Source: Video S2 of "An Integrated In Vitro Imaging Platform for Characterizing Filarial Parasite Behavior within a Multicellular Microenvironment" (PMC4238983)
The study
The authors build a motorized microscope platform that follows single infective third-stage (L3) larvae of the filarial parasite Brugia malayi in lanes of a PDMS (silicone) chamber, where human lymphatic endothelial cells and dermal fibroblasts can be cultured. They measure the worms' speed, thrashing, time spent in each region and persistence of direction.

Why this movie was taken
It is a sample clip from the test of the platform with the anthelmintic drug tetramisole, used at 0, 1.2 or 2.4 mM; this worm is in 1.2 mM. It is a single greyscale view with no fluorescent marker, lit by a halogen lamp through a 2.5x objective. Each lane holds one worm and measures 30 x 3 mm. Video was taken at 15 frames per second in imaging cycles of 2 s. No clock or scale bar is printed. The time since drug addition, and whether cells were in this lane, are not stated.

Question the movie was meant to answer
How does an L3 larva move, in body bending and in position, in 1.2 mM tetramisole?

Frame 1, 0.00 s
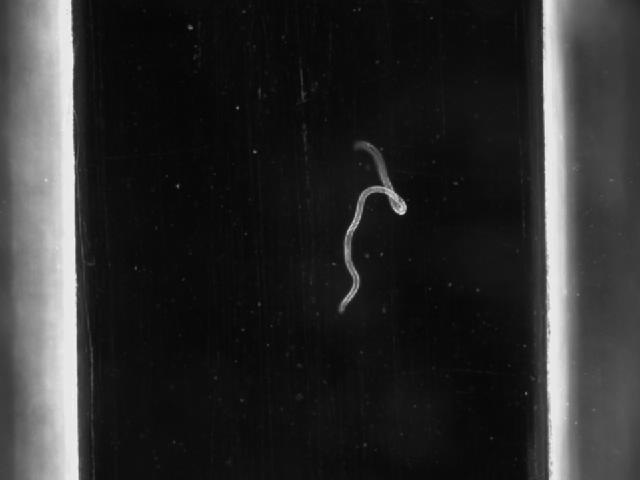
The larva is a muscular tube under internal pressure, here a Brugia malayi L3, the stage a mosquito passes to a human host. In nematodes, longitudinal body-wall muscles pull against a pressurised fluid core and flexible cuticle; with no circular muscle, contraction on one side bends the body while the other side relaxes. Excitatory cholinergic and inhibitory GABAergic motor neurons normally alternate the two sides, producing the waves a larva uses to crawl and migrate, for B. malayi toward the lymphatics. Tetramisole, whose active isomer is levamisole, opens nicotinic acetylcholine receptors on this muscle. Sustained opening should depolarise both sides and push the worm toward spastic paralysis, so the test is whether 1.2 mM leaves alternating bends and displacement intact.

At this instant the larva, about 1.6 mm long judged against the 3 mm lane, is strongly and unevenly bent: one region folds into a tight hairpin that crosses over itself, while the longer arm carries shallow alternating curves. Its muscle is therefore not uniformly shortened along the body. The arm beyond the hairpin is blurred, probably because it is lifted out of focus or moving. A single posture cannot separate active thrashing from held contraction, and head and tail are not yet distinguishable.

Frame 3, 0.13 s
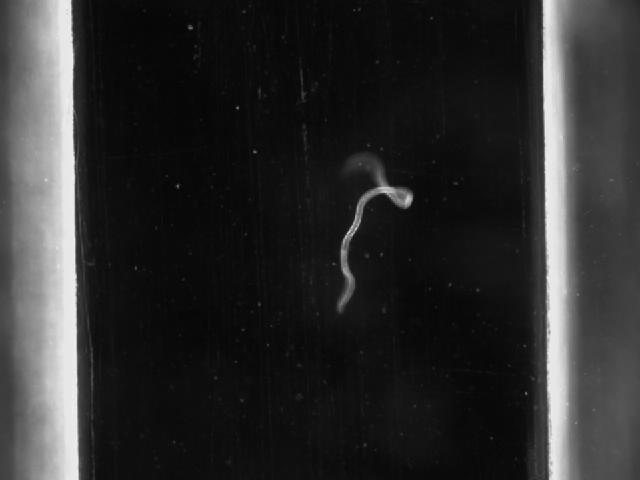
The larva is actively bending, so 1.2 mM tetramisole has not locked its body-wall muscle in a fixed posture at this point. Within 0.13 s the short arm beyond the hairpin curls into a tighter arc and its end sweeps roughly 0.2 mm, while the hairpin swings round and its narrow loop opens. The debris around the worm stays put, so flow or stage motion is unlikely. Such fast local reshaping fits muscle shortening on one side of the body while the opposite side lengthens, though elastic recoil of the pressurised body may add to it.

The short arm fades and broadens while nearby debris stays sharp, suggesting that it is rising or sinking out of focus as well as moving, so the bend is probably three-dimensional. The long arm keeps its alternating curves and shifts only slightly, with its tip nearly stationary. The worm is therefore changing shape with little net displacement so far; the interval is too short to judge rhythm or partial drug impairment.

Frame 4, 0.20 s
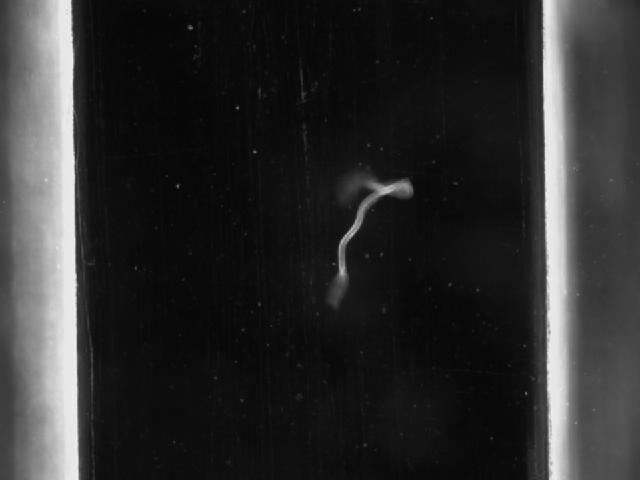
Movement now involves both ends of the larva, so neither end is held in fixed contraction at this moment. In a single frame interval, about 0.07 s, the hairpin swings roughly 0.08 mm and its open loop collapses into a compact fold, while the short arm beyond it sweeps down toward the mid-body. The far end of the long arm, quiet until now, blurs abruptly, and the sharp bend just before its tip is no longer visible. If that bend has truly straightened, muscle on its inner side has lengthened, which sustained levamisole-type depolarisation should hinder; a turn out of focus could also hide it.

The mid-body stays sharp and keeps its shallow curves, moving only slightly, so the larva flexes about a fairly steady middle and gains almost no ground. The two ends could be driven by separate local contractions, or the far end could be swung passively by torque carried through the stiff, pressurised body.

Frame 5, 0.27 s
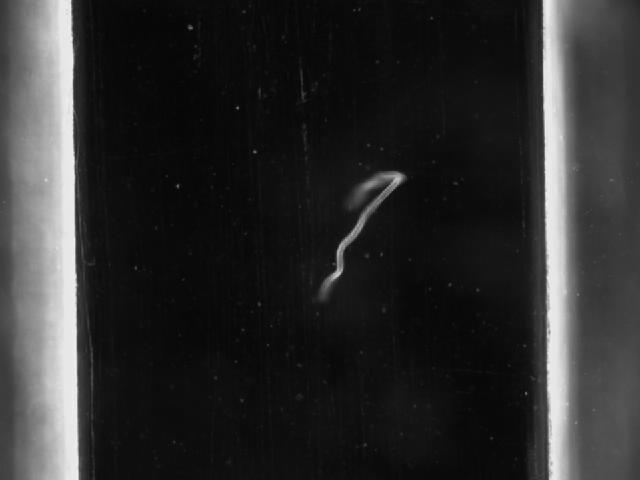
The larva unbends one stretch of its body while holding a tight fold next to it, so under 1.2 mM tetramisole its body-wall muscle can still change length locally. The long arm next to the hairpin, curved at 0.20 s, is now nearly straight, so muscle on the inside of that curve must have lengthened. The compact fold has become a clean, sharp bend, with the short arm swung back alongside the long arm and no longer crossing it. The straightened curve and the hairpin bend in opposite directions, so the change fits a shift in contraction toward the hairpin's inner side, although elastic recoil could contribute.

The far end swings about 0.1 mm sideways, and a sharp bend before the tip is visible again. It either re-formed within 0.07 s or was hidden by blur, so the possible relaxation there noted at 0.20 s is weak evidence. The mid-body barely moves: the larva thrashes without clear travel.

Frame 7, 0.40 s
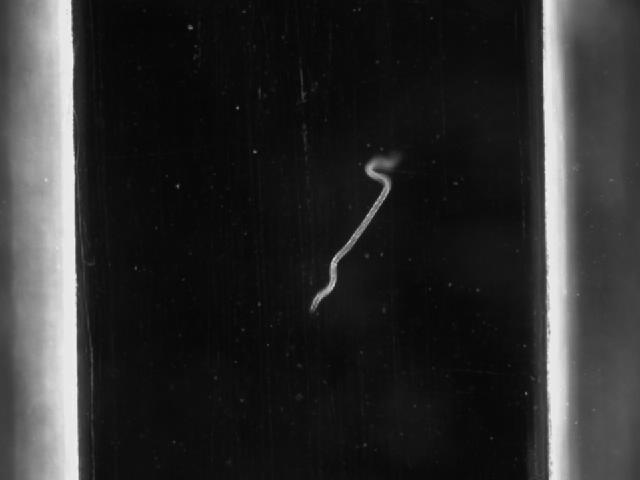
The larva now throws its short arm into the opposite bend, strong evidence that its muscle can still switch sides in 1.2 mM tetramisole. The hairpin opens to roughly a right angle, and a new reverse curve forms between it and the blurred end, which sweeps about 0.4–0.5 mm outward in 0.13 s. The same arm curved the other way at 0.27 s, so elastic recoil alone, which should only straighten it, is a poor explanation. More likely, muscle on the previously stretched side contracted as the other side let go. Midway the arm looks foreshortened, so part of the swing probably ran through depth.

The rest of the body is no longer steady: it slides roughly 0.1 mm lengthwise, away from the hairpin, with its small kinks carried along rather than travelling as a wave. Reaction to the swinging arm could explain this shift, so it is not yet evidence of sustained locomotion. The persistent kinks may be held contraction or normal posture.

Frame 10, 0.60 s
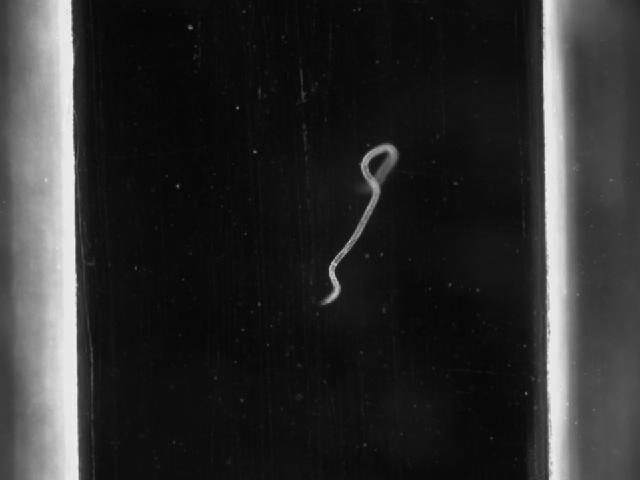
The larva completes a side switch in its short arm: muscle on the side that was stretched in the earlier hairpin is now shortened enough to coil the arm into a loop. Over 0.20 s the old hairpin flattens into a shallow curve. The reverse bend beyond it spreads along more of the arm, and the blurred end sweeps about 0.3 mm round until it overlaps the body. Elastic recoil would stop near straight, so bending this far the other way strengthens the case for active, alternating contraction in 1.2 mM tetramisole. Some of the apparent lengthening is probably the arm coming back into focus.

The far end also works: its two kinks deepen and its tip curls in, so these are not rigidly held contractions, as seemed possible at 0.40 s. Both kinks also come about 0.06 mm closer to that tip along the body, and the flattening old hairpin about 0.08 mm closer. Three bends shifting the same way are an early sign that curvature is travelling toward the far tip, as well as building in place, though small tilts through depth could add to it. Lengthwise sliding does not continue along the mid-body, which fits the earlier shift being a reaction to the swing. The larva thrashes vigorously, still without clear travel.

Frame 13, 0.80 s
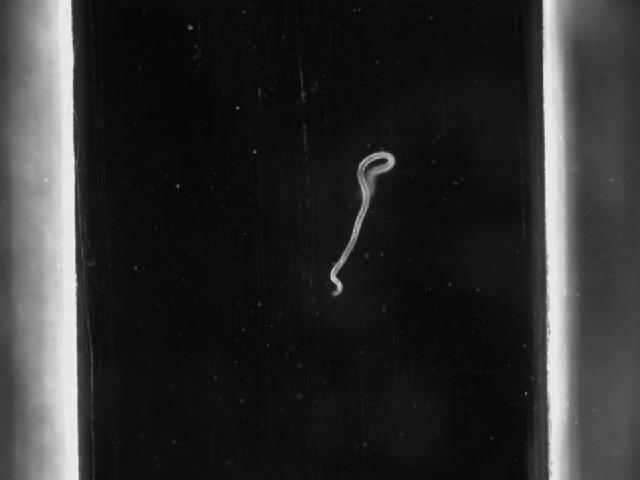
The larva now moves all its visible bends along the body toward the far tip, so in 1.2 mM tetramisole contraction is being handed from one stretch of muscle to the next. In 0.20 s the remnant of the first hairpin shifts about 0.16 mm that way, and the far end's two opposed kinks about 0.08 and 0.12 mm, close to 0.4–0.8 mm/s. The kinks crowd into a tight S as they near the tip, which hooks inward. Local contraction there may sharpen them, but a wave running toward the end explains their shift better.

In the short arm, the open loop narrows into a tight hairpin facing the opposite way from the first one, and an opposite bend forms beyond it. The blurred end still crosses the body until 0.73 s, then swings back within one frame to lie alongside it, probably as this counter-bend forms, although fluid drag or tilting through depth could also shape it.

In the lane, the loop and the nearer kink shift only about 0.05 mm toward the far tip, while the tip itself draws back about 0.1 mm. Part of the far end may therefore be feeding through nearly stationary bends, as in undulatory crawling, but the body as a whole has not clearly travelled.

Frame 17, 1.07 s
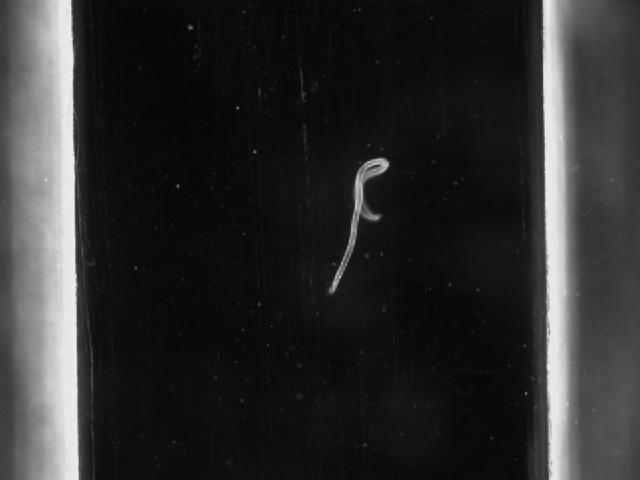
The larva passes the far end's two opposed bends toward its tip, where they fade out, so the muscle that tightened there by 0.80 s was not locked in by 1.2 mM tetramisole. The outer bend, already within about 0.05 mm of the tip, disappears by 1.00 s. The inner one moves from about 0.15 to 0.10 mm from the tip, weakening on the way, and by 1.07 s that end is nearly straight. It stays in focus throughout, which is much firmer evidence of muscle lengthening than the blurred episode at 0.20 s, though elasticity of the cuticle and internal pressure probably help.

Meanwhile, the short arm's blurred end extends alongside the body until about 0.93 s, then comes into better focus and curls outward. This strengthens the counter-bend seen at 0.80 s, making drag on the trailing end a less sufficient explanation. The hairpin narrows and barely moves in the lane, but about 0.1 mm less body lies between its crest and the far tip, with more visible beyond it. This bend is probably travelling toward the far tip too, although tilting through depth could mimic part of the shift. The far tip stays almost in place, so the larva still gains little ground.

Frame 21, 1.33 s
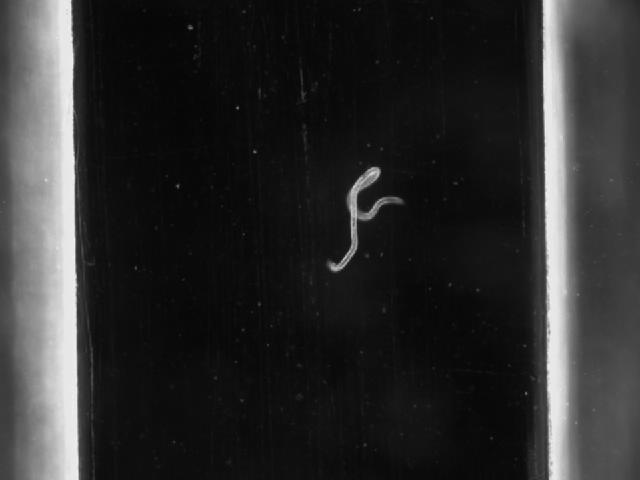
The larva keeps passing bends along its body as a wave, strengthening the reading at 1.07 s. The short arm gains a third bend near its end, so contraction alternates sides along hairpin, counter-bend and new reverse curve. The hairpin and counter-bend shift less than 0.1 mm in the lane, yet about 0.2 mm more body lies beyond the hairpin and about as much less on its other side, a rate near 0.8 mm/s. This matched exchange favours bends moving along the body toward the far tip over tilting through depth. In 1.2 mM tetramisole, motor neurons and muscle are therefore probably still coordinating alternating contractions, though impairment cannot be judged without an untreated worm.

The far end, nearly straight at 1.07 s, bends again. A shallow curve about 0.34 mm from the tip sharpens as it moves to about 0.2 mm from it, so this bend is probably arriving as part of the wave, while the tip itself hooks the same way. That tip draws in nearly 0.2 mm as the short arm's end pushes outward. The larva may be feeding along its own curved track, with the short-arm end leading, but this is too brief to show sustained travel or identify the head.

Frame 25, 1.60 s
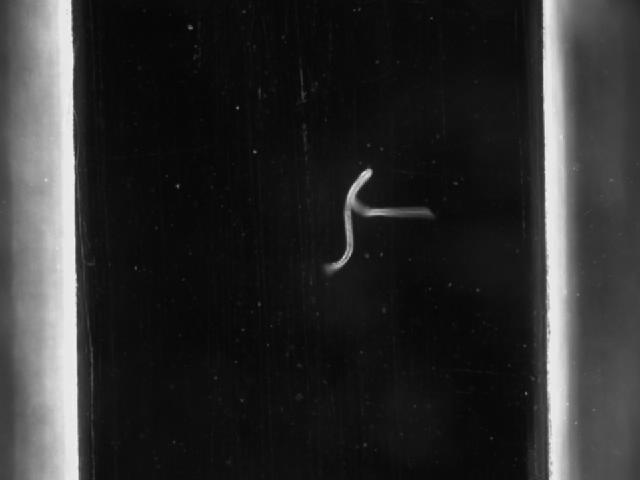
The larva unbends the outer part of its short arm, so the muscle that formed the third bend is not held contracted in 1.2 mM tetramisole. That bend flattens by 1.53 s, and the counter-bend opens, pulling the arm out of its overlap with the body. The arm's end reaches about 0.2 mm farther out, then blurs as the arm swings sideways. Muscle relaxation with elastic recoil could explain this; balanced contraction on both sides could also hold a section straight, so straightness alone does not show relaxed muscle.

The far end's hook deepens slightly until about 1.47 s, then opens, and its tip blurs. The tip is no longer drawing in, so this interval weakens the idea at 1.33 s that the larva was feeding along its own track. Between the moving ends, the hairpin's crest keeps nearly the same place on the body, so the bend's earlier progress toward the far tip has paused. Its two limbs now overlap as one thick stroke, probably because the fold is seen nearly edge-on, so muscle activity within it cannot be judged here. The larva reshapes vigorously with no clear sustained travel.

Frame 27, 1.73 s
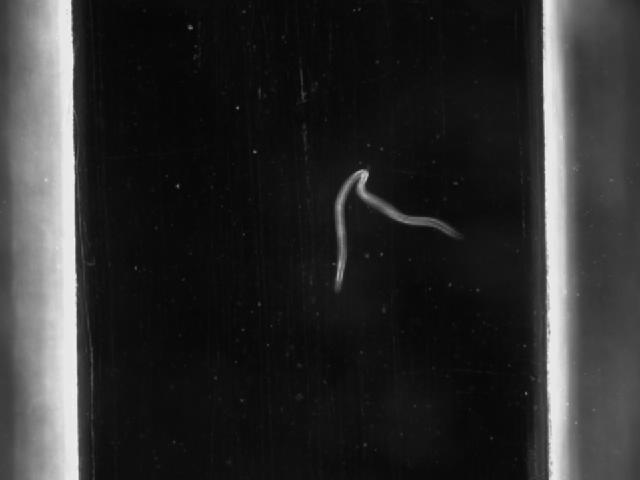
The larva spreads the two limbs of its hairpin, so the fold that seemed nearly fixed at 1.60 s can still change in 1.2 mM tetramisole. The bend's crest stays tight and almost stationary, but over 0.13 s the adjoining part of the long arm bows outward. The counter-bend lies closer to the crest, consistent with bends moving toward the far tip, although tilting through depth could also change that spacing.

The far end's hook unwinds until it is almost straight, its tip moving about 0.13 mm, so its second contraction also releases. The short arm swings away, its end reaching about 0.2 mm farther out with a shallow terminal bend like the one that flattened earlier. Local muscle activity probably re-forms it, but drag on the swinging end could contribute.

Both arms look longer, probably because the body is settling into the focal plane rather than stretching. The ends separate around a steady crest, so this is unfolding, not clear travel.

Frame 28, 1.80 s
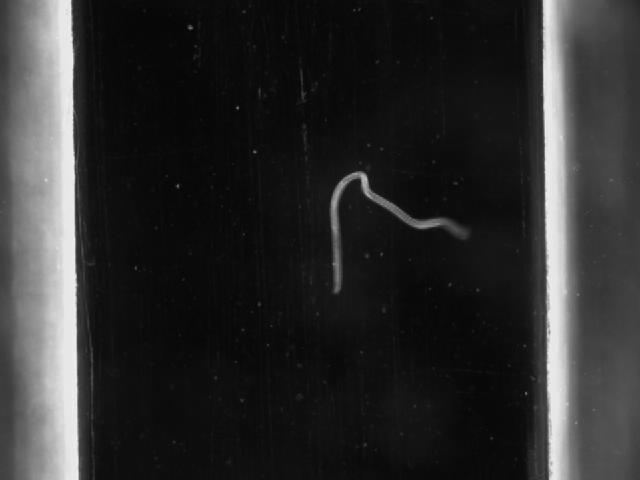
The larva redistributes its hairpin in 0.07 s, so the tight fold that has moved along the body through much of this clip is not locked by 1.2 mM tetramisole. The crest's pinched kink begins to open into a rounder arch reaching farther along the long arm, while the rest of that arm straightens with its tip almost still. Contraction has probably spread along the arch's inner side, fitting a bend moving toward the far tip, but untilting of a fold angled through depth would look similar.

In the short arm, the curve midway along sharpens and shifts about 0.1 mm outward, and the terminal bend opposite to it deepens as the end blurs. The end itself moves only about 0.04 mm, so the drag on a swinging end suggested at 1.73 s explains this less well than local contraction on alternating sides. The larva still flexes vigorously without clear travel.

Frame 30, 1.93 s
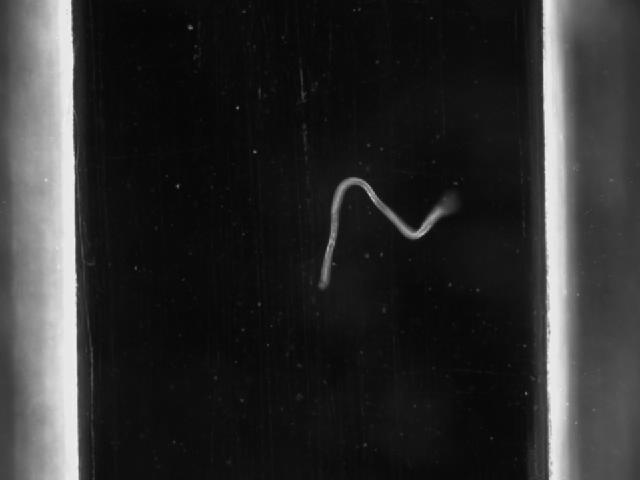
The larva deepens the bend midway along its short arm, so body-wall muscle in 1.2 mM tetramisole can still shorten quickly on one side while the other lengthens. The turn there roughly doubles, to about a right angle, in 0.13 s, and the arm's end sweeps about 0.2 mm. The bend keeps its distance from the arch's crest, but both now lie about 0.08 mm closer to the far tip along the body. This weakly fits curvature moving that way while the bend also builds in place; slight tilting through depth could look the same. The opposite terminal bend fades as the end blurs; its muscle may have relaxed, or the end may be tilting through depth.

The last pinch beside the crest smooths into an open arch, so that fold was not held contraction. The long arm gains a shallow opposite curve as its tip swings about 0.1 mm sideways, either from local contraction or as a reaction to the other end. The larva now alternates bends along its length but makes little net progress; partial impairment cannot be judged without an untreated worm.

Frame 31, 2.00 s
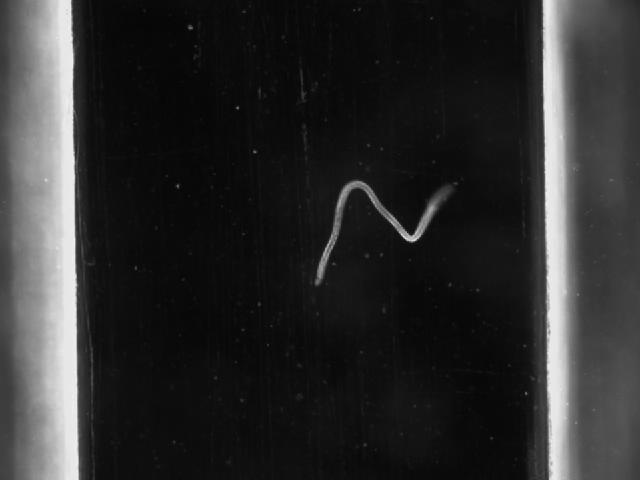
The larva keeps shortening muscle on the inner side of its mid-short-arm bend, so the contraction begun by 1.93 s is still building in 1.2 mM tetramisole. Over 0.07 s the turn tightens from about 90° to a little over 100°, and the blurred end sweeps roughly 0.1 mm, narrowing and showing a shallow opposite bend. That terminal bend may have been hidden by blur at 1.93 s, so muscle relaxation there is now less secure.

The bend also lies about 0.04 mm closer to the arch, with more of the arm visible beyond it. This weakly fits curvature moving toward the far tip, but the out-of-focus end could simply have tilted back into view.

In the long arm, the shallow counter-curve deepens as the tip moves another 0.04 mm the same way, and the arch narrows slightly. Three alternating bends now strengthen together, favouring coordinated muscle activity over passive reaction, while the body as a whole scarcely travels.

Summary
The larva moves by shortening longitudinal muscle on one side of a pressurised body while the opposite side lengthens. Tetramisole's active isomer, levamisole, opens muscle acetylcholine receptors and should favour sustained contraction on both sides. Over one 2 s cycle, no body region stayed contracted. The larva began folded in a hairpin (0.00 s), straightened part of its long arm by 0.27 s, and threw its short arm into the opposite bend by 0.40–0.60 s, a reversal that elastic recoil alone explains poorly. From about 0.5 s, bends travelled along the body toward the far tip, mostly at about 0.6–0.8 mm/s. Two opposed bends crowded into the far end by 0.80 s and faded out at its tip by 1.07 s; another bend moved toward that end by 1.33 s, and the far end was nearly straight again by 1.73 s. The new hairpin, formed by 0.80 s, shifted about 0.3 mm along the body by 1.33 s, paused, then opened into an arch, and by 2.00 s three alternating bends ran along the body. The ends swept widely while the body as a whole shifted little.

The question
The movie answers partly. In 1.2 mM tetramisole this larva thrashes vigorously: it changes sides (0.27 to 0.60 s), passes bends along its body (about 0.5 to 1.33 s), releases them (1.07 and 1.73 s), and ends in alternating curves (2.00 s). Its position changes little. Comparing 0.00 with 2.00 s, the middle of its visible outline moves roughly 0.1 mm or less, under a tenth of body length, although the short-arm end moves about 0.65 mm. It is therefore not paralysed here, but no sustained travel is seen. In the study's companion clip at 2.4 mM, one larva changes its outline far less, about 6% mismatch between successive frames against nearly 30% here. A larva in the study's example clip, whose treatment is not stated, reaches roughly 60%. That ordering fits a dose effect, but single worms cannot establish it. Time since dosing is unknown, and one 2 s cycle is too short to measure persistence of direction.

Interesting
First, the larva is active at a dose far above what stops adults. In adult B. malayi females, levamisole halves motility at about 10 nM within 30 s, and worms in 100 µM pass through spastic and flaccid paralysis before recovering over 2–3 h (PMC8280109). This L3 may be less sensitive, only just exposed, or already adapted. The movie cannot choose. Filming one larva from dosing through several hours, with receptor subunit expression compared between L3 and adult, would.

Second, bends moved toward the far tip. In C. elegans, forward waves run from head to tail (PMC6173582), so the more mobile short-arm end may be the head, or the worm may be reversing. Confidence is moderate for the wave's direction, because the in-focus long arm shows it, and low for the head. The far end bent and straightened twice, near 0.80, 1.07, 1.4 and 1.73 s, hinting at a wave period near 0.6–0.7 s, but two cycles are too few. Higher magnification to identify the head, with longer curvature maps across doses, would decide.

Third, the hairpin's crest drifted only about 0.2 mm in the lane from 0.80 to 1.73 s, yet a larger length of body passed through it by 1.33 s. Different muscle therefore formed the fold in turn, which argues against one drug-locked region. It probably reflects a wave moving backward along the body as the body slides forward, partly confused by a fold angled through depth. Two-view imaging would test this.

